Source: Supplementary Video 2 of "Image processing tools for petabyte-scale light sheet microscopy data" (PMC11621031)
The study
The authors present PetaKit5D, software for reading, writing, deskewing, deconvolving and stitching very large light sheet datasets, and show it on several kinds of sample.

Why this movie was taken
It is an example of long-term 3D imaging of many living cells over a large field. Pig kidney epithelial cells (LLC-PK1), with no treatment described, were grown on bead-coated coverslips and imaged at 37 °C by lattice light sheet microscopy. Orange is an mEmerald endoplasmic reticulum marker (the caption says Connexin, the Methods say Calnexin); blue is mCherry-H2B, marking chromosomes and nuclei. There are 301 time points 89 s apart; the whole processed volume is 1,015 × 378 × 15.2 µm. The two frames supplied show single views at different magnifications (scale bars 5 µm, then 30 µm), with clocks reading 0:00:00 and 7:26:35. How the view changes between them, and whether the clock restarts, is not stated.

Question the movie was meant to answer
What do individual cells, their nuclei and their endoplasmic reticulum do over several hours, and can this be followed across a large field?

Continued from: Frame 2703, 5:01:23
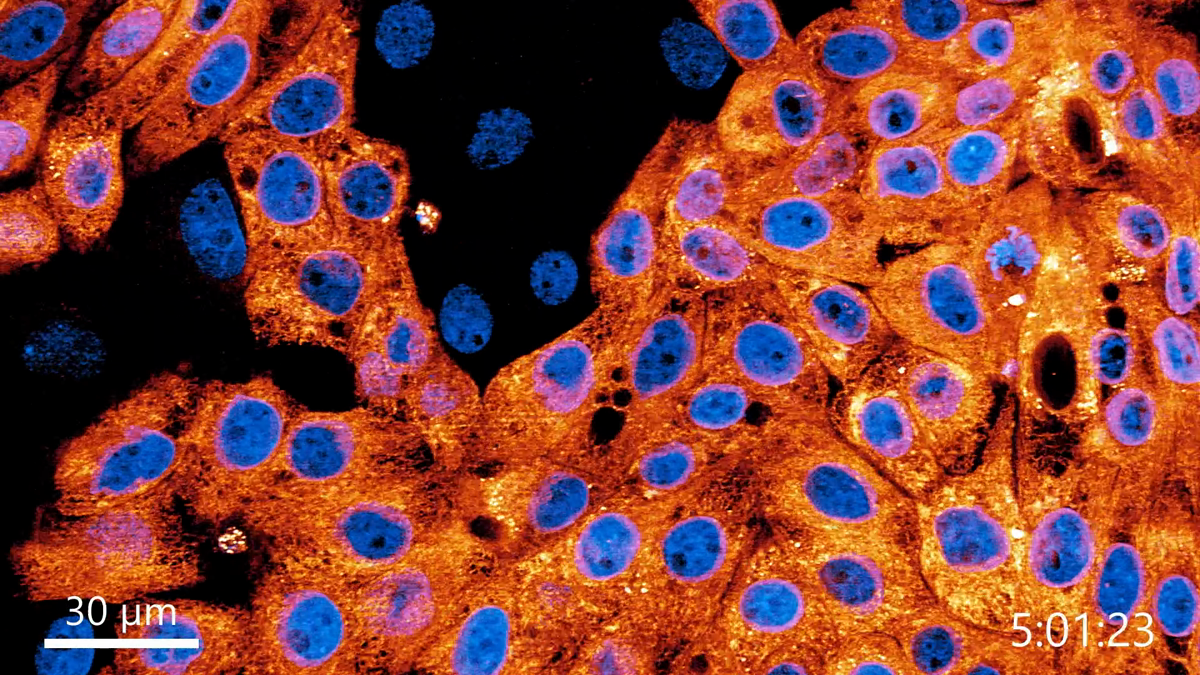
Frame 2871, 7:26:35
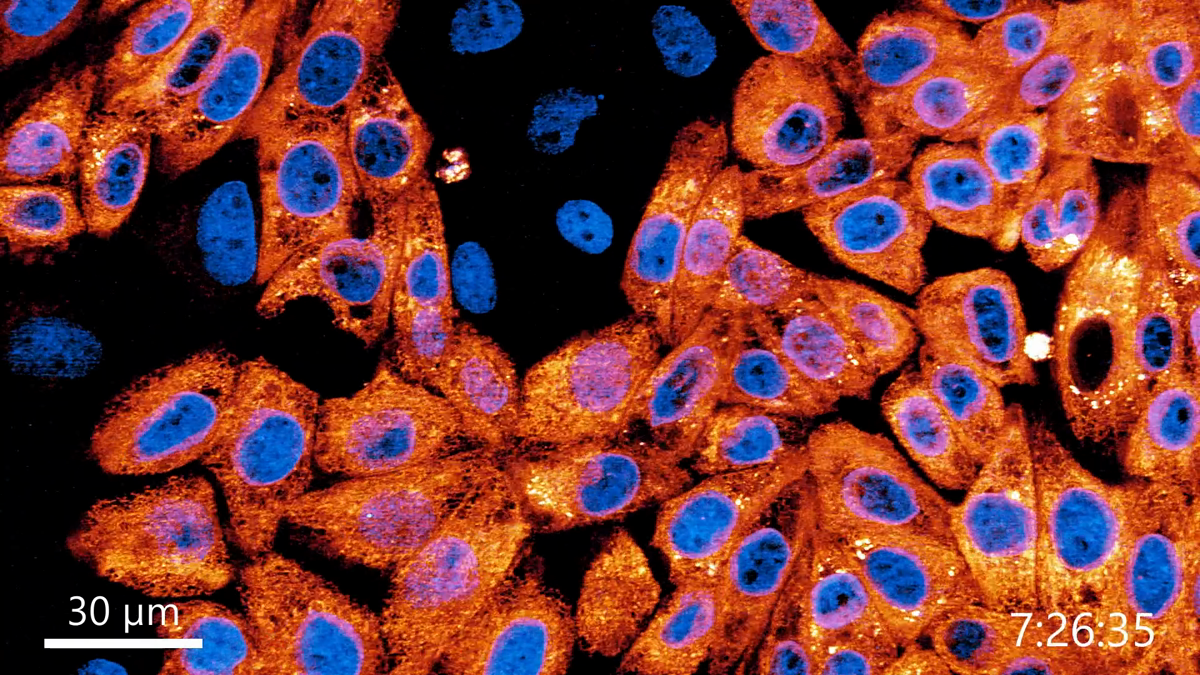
The labelled sheet loses cohesion, reversing the earlier closure. Cells narrow into separate, angular outlines while clefts open, first on the right by about 6:14, then through the centre and lower sheet by 7:26. The former sliver becomes a wide channel, so its sealing was temporary. Contractile pull probably exceeds adhesion; the second region parted at similar clock times in the same recording, which hints at a culture-wide stress, perhaps light exposure. However, several central nuclei become ER-overlaid in turn, so a rising section passing between domed cells could exaggerate the clefts.

The rosette-bearing cell fails to separate cleanly. Its chromosomes condense tightly at 5:18 and become two lobes joined by an H2B bridge at 5:23. The cell narrows between them, yet the bridge is still present at about 5:44 and 6:01; by 6:27 the lobes lie together again, and at 7:26 two ER-rimmed lobes share one compact outline. A chromatin bridge in the furrow, followed by its regression to a binucleate cell, fits best; crowded daughters remain possible.

The three nuclei from the tripolar division remain beside one another on the branch, each with ER around it. Near the bridged cell, a bright body about 5 µm wide appears by 5:18 and persists, probably a dying cell's remnant. ER-negative nuclei beside the branch narrow, suggesting that their invisible cells are also squeezed or retracting.

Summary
LLC-PK1 cells form a subconfluent epithelium that grows by spreading and dividing in place. In interphase, ER fills the cytoplasm and rims the nucleus. In mitosis, the rim is lost and ER surrounds a clear zone holding the chromosomes, as in the late-prometaphase cell at 0:00. That opening tour is one instant.

Three regions of the same culture are then replayed from the start, so their clocks run in parallel. In the first, ER-negative cells divided at 0:00, 0:55, 2:42 and 3:34, and labelled strip cells at about 1:59 and 3:30. A gap narrowed and patches met by 5:40, while a neighbouring junction opened from about 5:20. In the second, a packed colony divided in a burst, with five overlapping mitoses at 0:50-1:28; clefts opened at its margin by 6:31 and were wide by 6:49. In the third, a branch cell divided three ways at 2:19, and a breach narrowed by 5:01, then reopened as cells retracted between 6:14 and 7:26. Rounded or granular bright bodies were probably remnants of dying cells. Spreading, crawling and contractile pull probably drove these changes, but forces were not measured.

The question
The movie largely answers this for three regions. Individual nuclei and ER-labelled cells can be followed for over seven hours. Nuclear division is clear, and in one strip cell the ER-marked envelope can be followed through loss at 1:38-1:42, anaphase at 1:59 and re-formed rims by about 2:16. Loss of cell-cell contact is clear in the third region (5:01 to 7:26). The wide frame at 0:00 shows the field's scale, but no time course of the whole field is shown. ER-negative cells reveal only nuclei, and sectioning height mimics some nuclear and cleft changes.

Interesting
1. Three divisions go wrong. One strip cell keeps H2B bridges between its sets at 3:34, and a strand is still drawn out between the sisters after 6:00. A branch cell has a three-armed plate at 2:02-2:15 and makes three cells by 2:23. A rosette-stage cell at 5:01 forms two bridged lobes at 5:23 that lie together again by 6:27. I am sure of the bridges and the tripolar split, and moderately confident that the last became binucleate. Bridges can cause furrow regression, and tetraploid cells lacking p53 can divide in several directions (PMC8699595), but no single cell here links these steps. Measure DNA content, label centrosomes, tubulin and membrane, and count such errors in unimaged cells.

2. About twenty divisions are seen before 4:20, but only one clear one afterwards (5:01), and contacts are then lost widely in the second and third regions and at a few junctions in the first. Strong illumination is known to disturb mitosis (PMC10620154), so shared light stress is possible; crowding or medium change over time could also contribute. I am fairly sure of the sequence and unsure of the cause. Compare unimaged areas and lower light doses, label E-cadherin, and inhibit myosin.

3. ER-negative cells form sharply bounded groups yet divide repeatedly, suggesting inherited loss or silencing of the marker. I am confident that marker signal is undetectable and moderately confident in inheritance. Sort these cells, check for the transgene, stain endogenous calnexin, and trace lineages; reactivation by an HDAC inhibitor would support silencing.

